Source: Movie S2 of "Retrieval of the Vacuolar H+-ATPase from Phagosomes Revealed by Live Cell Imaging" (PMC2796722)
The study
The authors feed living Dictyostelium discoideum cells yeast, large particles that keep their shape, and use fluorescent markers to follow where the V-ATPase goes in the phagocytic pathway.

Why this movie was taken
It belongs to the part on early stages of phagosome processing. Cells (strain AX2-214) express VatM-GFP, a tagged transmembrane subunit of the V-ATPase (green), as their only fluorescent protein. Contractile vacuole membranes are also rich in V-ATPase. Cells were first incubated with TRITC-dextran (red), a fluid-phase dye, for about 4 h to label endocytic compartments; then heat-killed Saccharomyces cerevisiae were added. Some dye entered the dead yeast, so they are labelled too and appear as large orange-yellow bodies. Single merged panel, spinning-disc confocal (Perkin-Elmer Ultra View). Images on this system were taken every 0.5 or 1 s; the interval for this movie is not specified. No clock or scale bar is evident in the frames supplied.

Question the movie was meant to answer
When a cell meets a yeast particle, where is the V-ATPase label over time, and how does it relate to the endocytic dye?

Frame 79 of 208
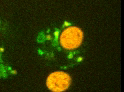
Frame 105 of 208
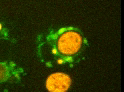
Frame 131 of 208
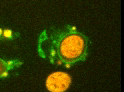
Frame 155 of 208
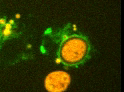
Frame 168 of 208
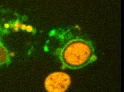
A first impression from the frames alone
Pump-rich, dye-poor vesicles disappear as the rim forms, while compact dye-rich endosomes remain: possible selective fusion. Frames: at 83 to 101 the vesicles against the yeast are mostly VatM-rich with modest dextran. From 105 to 119 strongly dextran-bright spots appear beside them. By 137 to 148 the cluster has largely gone and the rim is continuous, but compact dye-bright spots are still separate. Inference: the phagosome may draw selectively on one endosome class, high in pump and low in cargo, while dye-concentrated, probably older compartments dock without fusing. The notes discuss one endosome that stays docked, but not this change in the whole vesicle population. Vesicles could also simply leave the focal plane.

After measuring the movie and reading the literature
Do food vacuoles fuse only with dye-poor endosomes?
As one yeast-containing compartment in one amoeba gains its proton-pump coat, the vesicles that fade from beside it mostly carry moderate amounts of swallowed dye while some dye-packed spots remain in view, but following single vesicles does not show that the dye-packed ones are refused.

The decisive tests for selective fusion, volume imaging and dyes pulsed at different times, cannot be run on this movie, and the test that could be run came out against a clear rule. Of five well-tracked dye-rich vesicles near the yeast, only one was still tracked at frame 142; of ten intermediate ones, none; of four poor ones, one. Track loss is not proof of fusion, and these numbers cannot separate the classes.

What is seen is a proton pump arriving on one new phagosome. Pump-bearing vesicles gather on the cell-facing side of the yeast and give way to a continuous rim, with pump signal 3 px from the yeast rising from about 17 to about 100. The first reader was right about that, and that compact dye-bright spots are still seen afterwards.

The vanishing class was misdescribed. Intermediate-dye blobs fall from 3.21 to 0.67 per frame; dye-poor ones do not decline (0.63 to 1.33); dye-rich sightings go from 1.05 to 1.67. Dye-rich spots were present from frame 26, and one strongly dyed vesicle spreads into an arc and is lost by 96-103. Per-frame loss favours dye-rich survival (15/87 against 68/251) but p runs from 0.015 to 0.53 with settings, and a similar bias precedes the rim.

Dye also enters the gap around the yeast: red at 2 px climbs from 17 to 46 while it falls from 18 to 14 at the uningested yeast, and the yeast edge itself is not blurred at 123-142 on a quiet flank. One cluster is replaced by rim and gap between frames 121 and 122 without a focus jump. I infer fusion of dye-carrying endosomes; leakage from the yeast is not excluded, and the cause of persistence is untested. Loss from the single plane, easier detection of isolated yellow spots, and smeared colour remain sufficient for the class difference.

The paper reports that dye-bearing pump vesicles fuse and that dye-free ones also surround the phagosome; Figure 1B marks dye-bearing bodies still at the rim at 173 s. Its Figure 10 legend reports two small dye-saturated endosomes incorporated by an older phagosome, so dye richness is no absolute bar. S1 repeats cluster-then-rim once, without dye; S12 shows late phagosomes only.

The general idea has been tested elsewhere: macropinosomes fuse with Dictyostelium yeast phagosomes only while young, and a ten-minute chase leaves about 20% of delivery (PMC13143211). What is left is an untested suggestion that dye concentration marks lost competence. Low interest.

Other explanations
(1) Selective fusion, dye-rich compartments refractory: about 20% as a real contributor. For: rich sightings persist; 1 of 5 rich tracks lasts 119-156. Against: 4 of 5 rich tracks also end by 142; loss-rate difference is setting-dependent and precedes the rim; the one persistent spot lies 9-10 px from the yeast, so docking is not shown; Figure 10 legend reports 2 small dye-saturated endosomes incorporated into an older phagosome, so dye richness is no absolute bar.
(2) Leaving the focal plane: certain contributor, about 20% as main cause. For: loss 0.1-0.67 per frame for far blobs, many bins tiny; rich spots blink at 118-131. Against: rim and gap dye rise together with cluster loss; no focus jump at 121-122.
(3) Detection bias: about 50% as a major part of the class difference. For: isolated yellow spots are easier to link than green blobs beside a green rim; bias already at 30-60; rich tracks are longer (median 15 frames against 8).
(4) Kiss-and-run or content sorting before fusion: about 10%, unresolved at 124x92 pixels.
(5) Dye-free green bodies are contractile vacuole: about 15% for the poor class; the left crescent looks like one (inference from shape).

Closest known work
Nearest: PMC13143211 (J Cell Sci 2026; opened): Dictyostelium Rab7- and VatM-positive endosomes, including macropinosomes, cluster on yeast phagosomes and deliver dextran; a 10 min chase leaves about 20% of delivery; competent only when 2-8 min old. Same: cluster, then only a subset fuses. Differs: pulse-chase and mutant, no dye/pump ratio after long loading. Left as new: only the untested idea that dye concentration marks lost competence. PMC2796722 (source; opened): both dye-bearing and dye-free pump vesicles; no selectivity. PMC6382210 (opened): PIKfyve needed for VatM delivery; dextran concentration delayed in the mutant. PMC10309190 (opened): transient PI(3,5)P2 on macropinosomes, which shrink after a dextran pulse. PMC8186482 (abstract only): tethering and kiss-and-run in HeLa late endosomes.

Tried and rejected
Absolute red classes within 9 px: rim bumps enter the low-red class. Shell pixel counts: no clean class trend. Loss per frame under six settings: bias towards losing poorer blobs, but variable and already present before the rim. Track-level fates: too few tracks, no class separation. Frames 143-200 as support (same cut-off, p=0.001-0.008) rejected: many detections are one docked spot and rim bumps. Dye first appearing at 105: rejected. A focus jump as the cause of the 121-122 step: not seen. Right-flank red at 190-208 not used: vesicles sit on that flank by then (kymograph). Not possible here: volume imaging, two-colour pulse-chase, repeat of the dextran experiment in another new phagosome.

